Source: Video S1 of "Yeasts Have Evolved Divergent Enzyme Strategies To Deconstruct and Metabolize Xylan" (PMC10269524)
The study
The authors compare how three yeast species from different habitats, Blastobotrys mokoenaii (savanna soil), Scheffersomyces lignosus (guts of wood-boring insects) and Wickerhamomyces canadensis (red pine), deal with the plant polysaccharide xylan, using growth tests, co-cultures and enzyme assays.

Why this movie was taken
It is an agar plate assay of species grown apart or near each other. Washed cells pregrown on xylose (10 µl, OD600 of 5) were spotted on minimal-medium agar containing 0.4% wheat arabinoxylan. Labels: Bm, B. mokoenaii; Sl, S. lignosus; Wc, W. canadensis. Left plate: Bm, Sl and Wc; middle plate: Sl and Wc without Bm; right plate: Bm alone. There is no fluorescent marker; these are ordinary photographs, taken to follow colonies and any clearing of the xylan in the agar. Plates were kept at room temperature and photographed daily; the printed label runs from Day 1 to Day 21 (18 frames, so some days may be missing). No scale bar.

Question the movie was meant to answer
How does each spot, and the agar around it, change over time, and does this depend on which other species share the plate?

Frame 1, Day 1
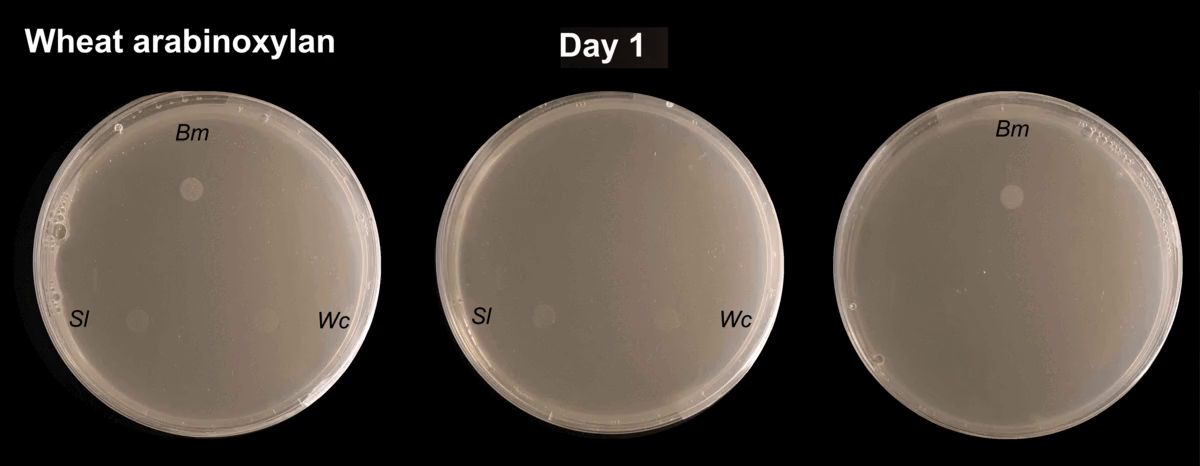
Three yeasts face a carbon source too large to swallow: wheat arabinoxylan, a chain of β-1,4-linked xylose carrying arabinose side groups. In xylan-degrading microbes generally, secreted or surface-bound endoxylanases cut the backbone into short oligosaccharides, then β-xylosidases and arabinofuranosidases release xylose and arabinose, which transporters carry into the cell. Enzymes and fragments that escape into the agar can diffuse, so one species' digestion could feed a neighbour, while rivals could also compete for the sugars. The three plates probe this: B. mokoenaii with both partners, the partners without it, and B. mokoenaii alone. Loss of haze around a spot would suggest enzyme acting beyond the colony.

At Day 1, B. mokoenaii forms a thin but clear, even disc on both of its plates, standing out from the agar by about 15% with or without the other species. S. lignosus and W. canadensis are only faint films, at about 3%, whether or not B. mokoenaii is present. Since all were spotted at the same OD, B. mokoenaii has probably begun growing sooner, although differences in cell size or light scattering could contribute. The agar remains uniformly hazy, with no halo around any spot, so neither visible xylan clearing nor an effect of neighbours has appeared yet.

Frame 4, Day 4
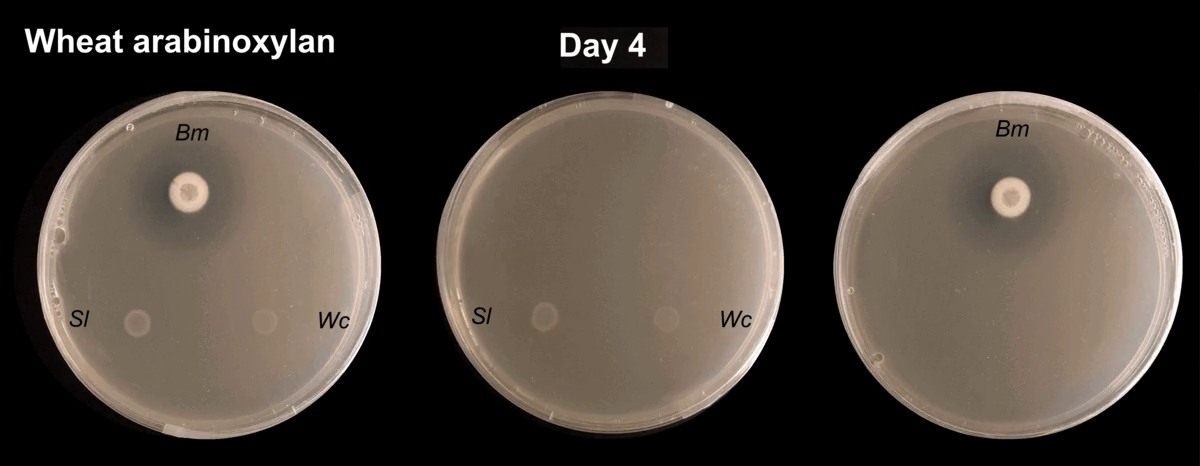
*B. mokoenaii* is now digesting arabinoxylan well beyond its own cells. A cleared zone appears around it by Day 2 and by Day 4 is roughly three colony widths across, so its leading edge has outrun the colony, which has not quite doubled in diameter. Released endoxylanase diffusing through the agar is the likeliest cause, cutting chains until they no longer scatter light; in liquid culture this species does secrete a soluble GH11 xylanase on wheat arabinoxylan (PMC8254220). The sugars freed would feed the colony. Its growth is strongest at the margin, leaving a thick outer ring around a thinner centre, probably because cells at the edge meet fresher substrate, though a switch to filamentous growth there could contribute.

The halo is similar whether *B. mokoenaii* is alone or with partners, so it needs no help to clear xylan. *S. lignosus* has thickened several-fold from its first faint film into a small, distinct spot, while *W. canadensis* has barely changed; neither clears anything visible. *S. lignosus* may be slightly denser on the plate shared with *B. mokoenaii*, but the visible halo has not reached it, so cross-feeding remains unproven.

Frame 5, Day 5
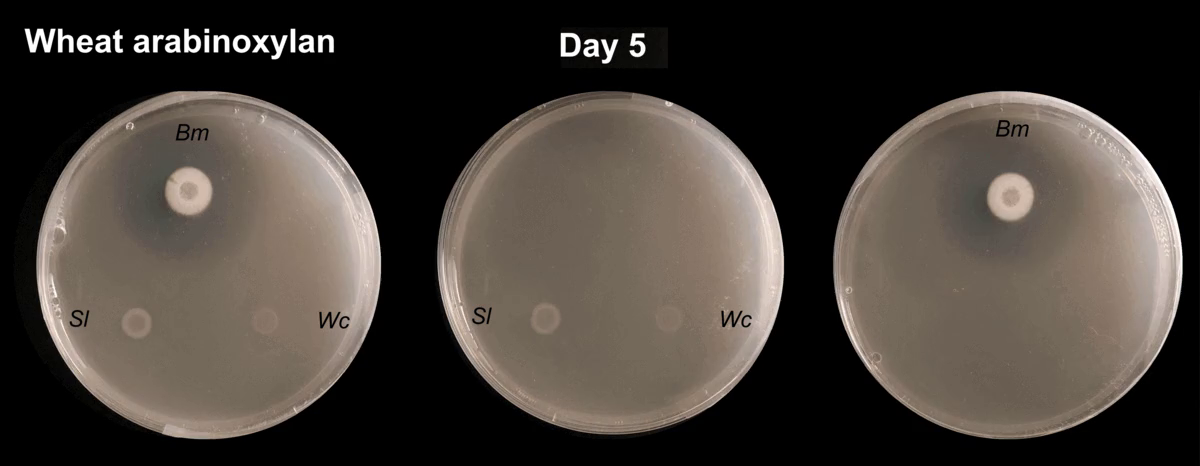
*B. mokoenaii* keeps spending its sugar on outward growth while its enzyme works further into the agar. In one day the colony widens by roughly a fifth, and almost all of the gain is in the thick outer ring. The thin centre keeps about the same size, supporting margin-driven expansion over general thickening. The cleared zone spreads by a similar or slightly larger proportion, so digestion stays well ahead of the cells. Its soft outer edge fits a diffusing enzyme that becomes dilute with distance, leaving partly cut xylan at the front. Both colony and halo still match with and without partners.

*S. lignosus* gains only a little, and about equally with and without *B. mokoenaii*, so the earlier hint of a denser shared-plate spot is not strengthened. In liquid culture it grows well on this xylan with mainly cell-associated xylanase (PMC8254220), so it is probably digesting chains at its own surface, which would feed it without leaving a wide halo; reserves or traces of other nutrients could add to this. *W. canadensis* hardly changes. The visible halo still stops short of both, although small sugars could travel beyond it unseen.

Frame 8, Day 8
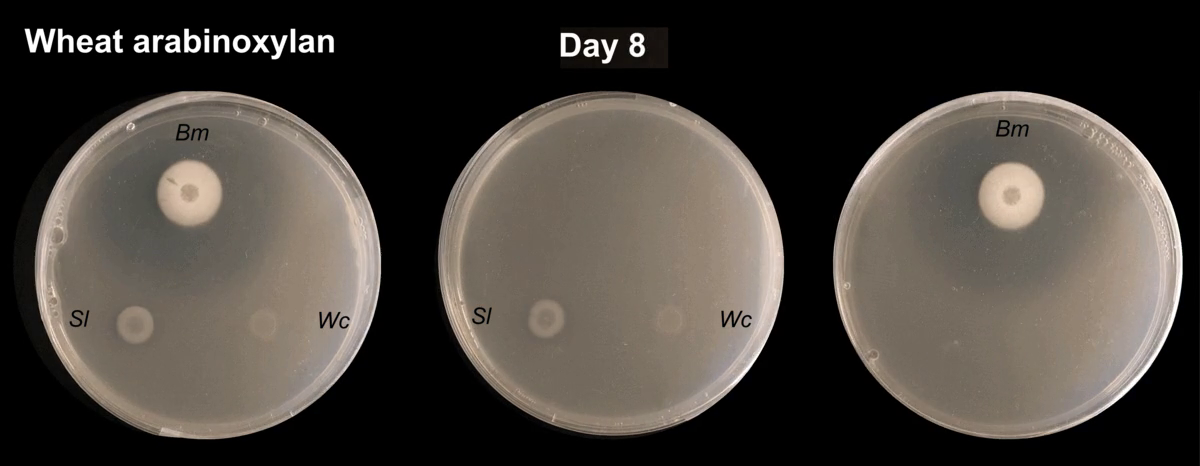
*B. mokoenaii* has settled into steady outward growth behind an enzyme front that keeps advancing. Its colony widens by about 40% in three days, adding a similar width each day, while the thin centre stays the same size. Near-constant expansion is expected if only a band of cells at the rim drives the spread, probably because the sugar supply is best there. The cleared zone extends by very roughly half, reaching the nearby plate wall and pushing further toward the plate centre. Its edge stays soft, consistent with thinning enzyme and partly cut chains. Colony and halo still match with and without partners.

*S. lignosus* spreads by about a fifth on both its plates, so its spread gains nothing visible from *B. mokoenaii*, though its spot has become slightly denser on the shared plate since Day 7. Without *B. mokoenaii*, the agar hugging *S. lignosus* is just beginning to darken in a thin rim, barely above the background. If real, this is its own xylan clearing, from a little enzyme that escapes the cells. *W. canadensis* remains a faint film on both plates. *B. mokoenaii*'s halo is approaching *S. lignosus* but has not clearly reached it.

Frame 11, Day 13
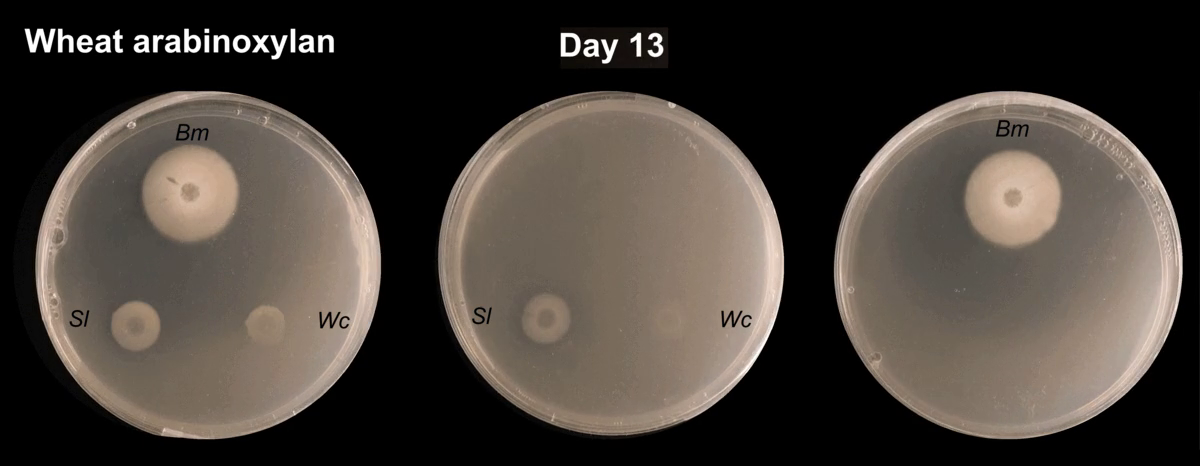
Both partners now fill in when *B. mokoenaii* shares their plate, the clearest sign so far that its digestion reaches them. Its cleared zone has spread past the plate centre to their spots. From about Days 9–10 *W. canadensis* thickens there into an obvious colony, most strongly on the side facing *B. mokoenaii*, as expected if food arrives from that direction. *S. lignosus* becomes roughly twice as bright against the agar as on the other plate, only partly because the agar behind it has darkened. Xylose, arabinose or short oligosaccharides cut by *B. mokoenaii* are probably feeding both, though another secreted nutrient is possible.

Spread does not follow the same rule. *S. lignosus* widens by roughly a third on both plates. *W. canadensis* without *B. mokoenaii* stays very thin but is now extending a faint fringe past its original spot, so it is not simply idle.

Without *B. mokoenaii*, *S. lignosus* now carries a complete, narrow cleared rim, so it releases some xylan-cutting enzyme of its own.

*B. mokoenaii* widens by nearly half at about its earlier daily rate, equally alone or with partners. Sharing therefore carries no visible cost to its spread so far.

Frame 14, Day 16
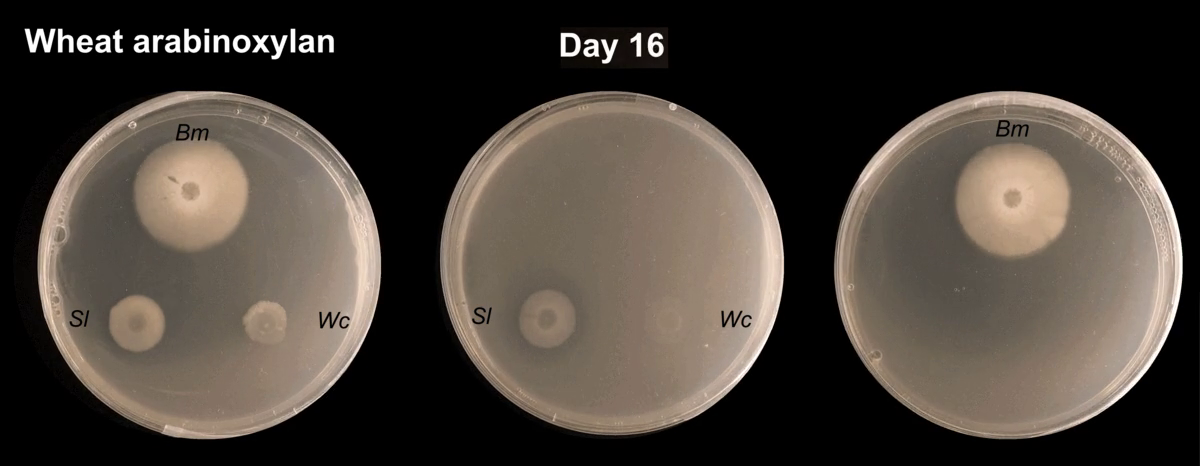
*S. lignosus* strengthens its own xylan digestion. On the plate without *B. mokoenaii*, its cleared rim is darker than at Day 13 and reaches roughly half a colony radius beyond the edge, so it probably releases a little endoxylanase, or enough leaks from its cells to act nearby. This fits its steady widening, by about an eighth on both plates. It thickens further only on the shared plate, where any halo of its own is hard to separate from *B. mokoenaii*'s clearing.

That small halo stops well short of *W. canadensis*, yet *W. canadensis* keeps spreading there as a very thin film, now about as wide as the colony beside *B. mokoenaii*. It may live on weak digestion at its own cell surface, or on nutrient traces. Beside *B. mokoenaii* the same width is packed with far more cells, with a lobed margin and patchy surface, still thickest on the side facing *B. mokoenaii*. Neighbouring digestion therefore seems to raise how densely *W. canadensis* grows rather than how far.

*B. mokoenaii* widens by nearly a fifth at its steady rate, alone or with partners, and its clearing now covers most of both plates, leaving haze mainly at the far edge.

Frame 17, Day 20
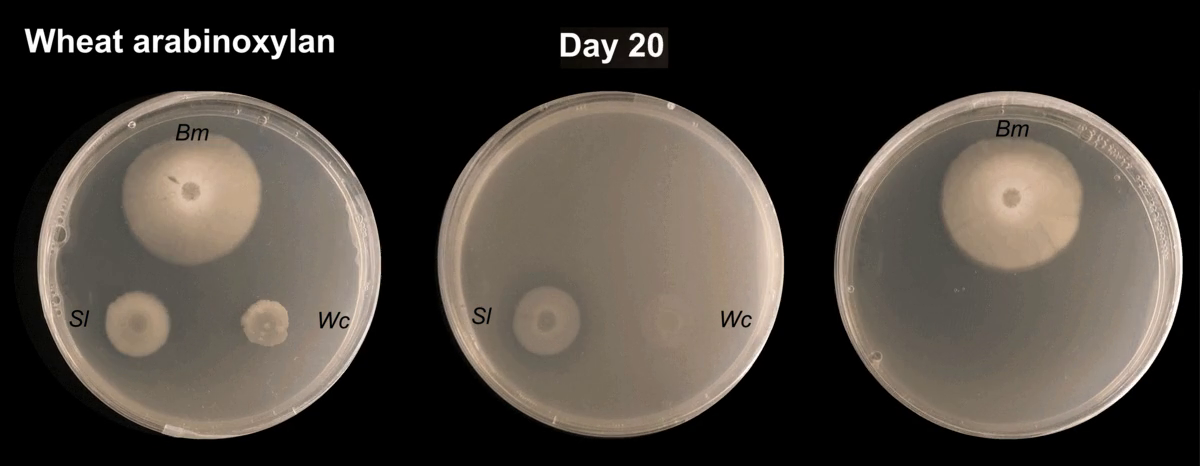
*B. mokoenaii* still has food enough to widen by about a fifth in four days, at its steady daily rate and equally alone or with partners, although the agar ahead of it was cleared days ago; soluble fragments probably still supply the rim. Its spread is no longer even: the side near the plate wall advances less than the side facing open agar, most clearly on the shared plate. The wall side has less agar to draw on, so sugar may be running short there, though drying could also slow growth. On the solo plate, radial seams lengthen beside a flattened flank and another appears on the opposite flank. They could mark neighbouring cell lineages carried outward together, or folding of the colony. Haze fades further at the far edge, so enzyme already spread through the agar is probably still cutting chains.

*S. lignosus* widens by roughly 15% on both plates. Without *B. mokoenaii* its halo moves outward with the margin but grows no clearer.

Beside *B. mokoenaii*, *W. canadensis* widens only slightly while it thickens, its lobes becoming more distinct. Without it, the film spreads further and is now slightly the wider of the two, but stays almost transparent, so dense growth still goes with access to *B. mokoenaii*'s cleared xylan.

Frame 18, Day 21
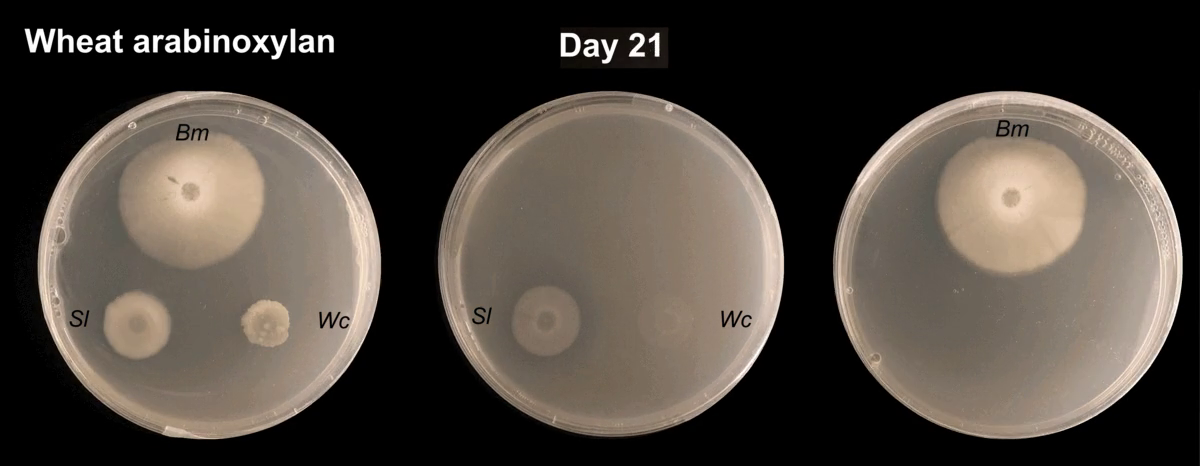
*B. mokoenaii* is still expanding on its digested xylan, and the unevenness persists. Its colony widens by about 5–7% in a day, with or without partners, no slower than before. It now reaches roughly a quarter to a third farther toward open agar than toward the nearby plate wall, where the edge moves least. This fits a rim limited locally by what the remaining agar can supply, or by drying near the wall, and shows no penalty from feeding neighbours.

*S. lignosus* widens by a few percent on both plates, close to its usual daily pace, and is far denser beside *B. mokoenaii*. Without *B. mokoenaii* its halo remains, about as strong as the day before.

*W. canadensis* beside *B. mokoenaii* hardly widens but looks bumpier, so cells may be piling up in patches. Without *B. mokoenaii* it ends as a film about twice the width of its original spot, as broad as the colony beside *B. mokoenaii* but nearly transparent. In richer liquid medium it grows well alone on this xylan, using cell-associated xylanase (PMC8254220), so here the neighbour's digestion probably boosts its yield rather than being strictly required. No sugar transfer was measured.

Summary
*B. mokoenaii* feeds on arabinoxylan by digesting it outside its cells, probably with diffusing endoxylanase that cuts chains into fragments small enough to process and import; it is known to secrete a GH11 xylanase (PMC8254220). It forms a thin, clear disc by Day 1 and a halo by Day 2. Its colony then widens about sixfold by Day 21, at a near-steady rate led by the rim, while clearing spreads over most of the plate. After Day 16 it spreads less toward the plate wall than toward open agar.

*S. lignosus* spreads slowly and equally on both its plates. Without *B. mokoenaii*, it shows a faint, narrow halo from about Days 8–9, suggesting modest enzyme release or leakage. Beside *B. mokoenaii* it becomes much denser.

*W. canadensis* clears nothing visible. With only *S. lignosus* it spreads as an almost transparent film to about twice its first width. Beside *B. mokoenaii* it reaches a similar width but thickens from about Days 9–10, as the clearing approaches and first on the side facing it, into a lobed, bumpy colony. It probably gains from sugars released by its neighbour, while *B. mokoenaii* spreads equally with or without company.

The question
The movie answers the question partly. It clearly shows how each spot and its agar change: *B. mokoenaii* clears broadly (from Day 2), *S. lignosus* weakly and later (Days 8–21), and *W. canadensis* not visibly. Neighbours change density rather than spread. Both partners grow denser with *B. mokoenaii*, most strikingly *W. canadensis* (Days 13–21), yet neither spreads farther there, and *B. mokoenaii* is unaffected. The authors' beechwood xylan plates (Video S2) show the same for *W. canadensis*: thin film without *B. mokoenaii*, denser lobed colony with it.

Cross-feeding is inferred, since no sugars were measured. There are no pairwise plates with *B. mokoenaii* and no *S. lignosus* or *W. canadensis* alone, so a joint effect of two neighbours remains possible. Only one plate per condition is shown, and no plate lacks xylan, so growth on traces in the agar cannot be subtracted.

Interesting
1. Both partners spread as far without *B. mokoenaii* as with it, but far more thinly (Days 13–21). Scarce food may be spent on exploring outward and extra sugar on piling up cells. I am fairly sure of the pattern, less of the cause. Cell counts per colony area, on agar with no carbon source and with added xylose or xylo-oligosaccharides, would test it.

2. *S. lignosus* shows its halo only after about a week, against one or two days for *B. mokoenaii*. Mostly cell-bound enzyme, known for this species in liquid culture (PMC8254220), may leak slowly, be induced late, or escape from dying cells. I am fairly sure of the halo, less of its first day, as faint clearing is easily missed. Assaying xylanase in agar plugs over time, alongside viability staining and xylanase transcripts, would separate these.

3. *W. canadensis* beside *B. mokoenaii* turns lobed and bumpy while widening little (Days 16–21), after thickening first on the side facing *B. mokoenaii* (Day 13). Uneven sugar supply, faster-growing variants, adhesive cells or uneven founding cells could cause this; I am sure of the shape, unsure of the reason. Re-spotting cells from lobes and flat areas would show whether the trait is inherited, and microscopy would reveal cell form.

